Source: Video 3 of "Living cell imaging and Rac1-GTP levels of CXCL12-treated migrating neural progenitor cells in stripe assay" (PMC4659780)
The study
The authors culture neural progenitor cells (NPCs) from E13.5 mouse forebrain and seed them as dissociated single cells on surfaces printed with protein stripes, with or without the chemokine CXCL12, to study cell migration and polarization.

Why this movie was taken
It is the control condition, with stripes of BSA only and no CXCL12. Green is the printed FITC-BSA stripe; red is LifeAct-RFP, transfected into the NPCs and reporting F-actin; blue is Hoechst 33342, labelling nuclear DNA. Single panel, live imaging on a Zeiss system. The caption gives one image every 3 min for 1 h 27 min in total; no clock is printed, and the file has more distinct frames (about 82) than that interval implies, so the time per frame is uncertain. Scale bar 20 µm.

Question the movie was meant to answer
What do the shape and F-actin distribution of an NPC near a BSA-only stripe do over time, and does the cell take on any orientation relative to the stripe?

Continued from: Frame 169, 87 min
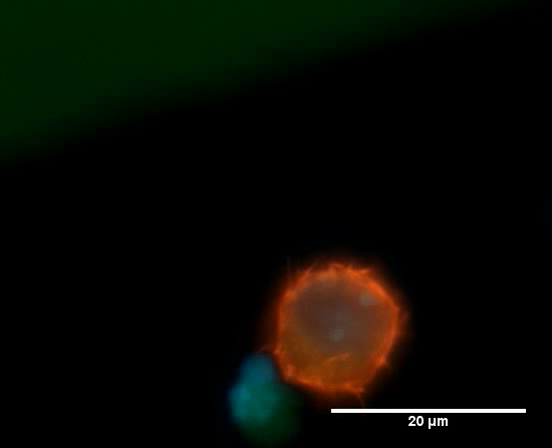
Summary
Migrating neural progenitors need a front where Rac1 and Arp2/3 build branched actin, and a rear contracted by myosin II. This progenitor, beside a BSA stripe, never established that division; these molecules were not imaged.

At 0 min it was round, about 13-15 µm across, with scattered LifeAct-marked rods and puncta. Most F-actin remodelling came in the first step between exposures (by 4 min), when bundles appeared, tilted or faded on several sides; slighter growth followed to about 14 min. From then to 34 min most bundles persisted, perhaps held by adhesions or cross-linkers, although subunits could still exchange.

At 36 min a probable focus shift away from the substrate, which also blurred the stripe, replaced the rods with a cortical F-actin ring around an off-centre nucleus, so the rods' loss does not show disassembly. The ring kept its diameter apart from a focus-like step of about 1 µm at 70 min, suggesting a cross-linked cortex near balance between actin assembly and myosin tension. Shared shifts of cell, neighbour and stripe were stage drift. From about 48 min FITC-channel signal rose in both progenitor and neighbour relative to the stripe, with no change in cell shape.

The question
The movie answers it for this one cell. The progenitor stayed round, and its F-actin changed locally without gathering into a front (0, 16 and 30 min). Later frames show a cortical ring with spikes on several sides (55 and 87 min). It neither extended a leading process nor moved toward or away from the BSA: its distance from the stripe held to within about 0.4 µm over 0-34 min, and later differences came with blur or dimming of the stripe. The nucleus lies toward the stripe, but without a front this is not migratory polarity.

In the study's CXCL12 movie, a progenitor that was already elongated spread an F-actin-rich, spiky front roughly facing its stripe within about 25 min, with its nucleus behind. The control cell did nothing comparable. The contrast fits chemokine guidance, but the starting shapes differed and there is one cell per condition.

The focus shift prevents comparison of bundles across 36 min. The cell body never touched the stripe, so contact responses were not tested.

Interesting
1. The nucleus sits a little over 1 µm off-centre toward the stripe (36-87 min), with more cytoplasm on the far side, the opposite order to the CXCL12-treated cell, whose nucleus trails its front. This could be an internal axis inherited from the tissue or last division, or chance. Off-centre position: fairly sure; meaning: low confidence. Test with centrosome and Golgi markers, z-stacks, and many cells at varied stripe angles.

2. Several outward-pointing F-actin bundles outlast local remodelling (4-34 min, about ten real exposures). They probably lie on the cell's underside and may be anchored microspikes or retraction fibres. Persistence: fairly sure; anchoring: a guess. Test with paxillin and fascin markers, TIRF imaging, and photobleaching to measure subunit exchange.

3. FITC-channel signal climbs from about 48 min in the neighbour, over its lobed DNA and a haze beside it, and more weakly throughout the progenitor, while the stripe dims. It could be stress autofluorescence [PMC6092379], Hoechst photoconverted by UV exposure [PMC6392149] or FITC-BSA uptake; the CXCL12-treated cell shows no such sustained rise. The rise relative to the stripe: fairly sure; cause: unknown, because exposure or display also changed at 70 and 87 min. Test with unlabelled stripes, cells without Hoechst, reduced UV, and annexin V or caspase reporters.

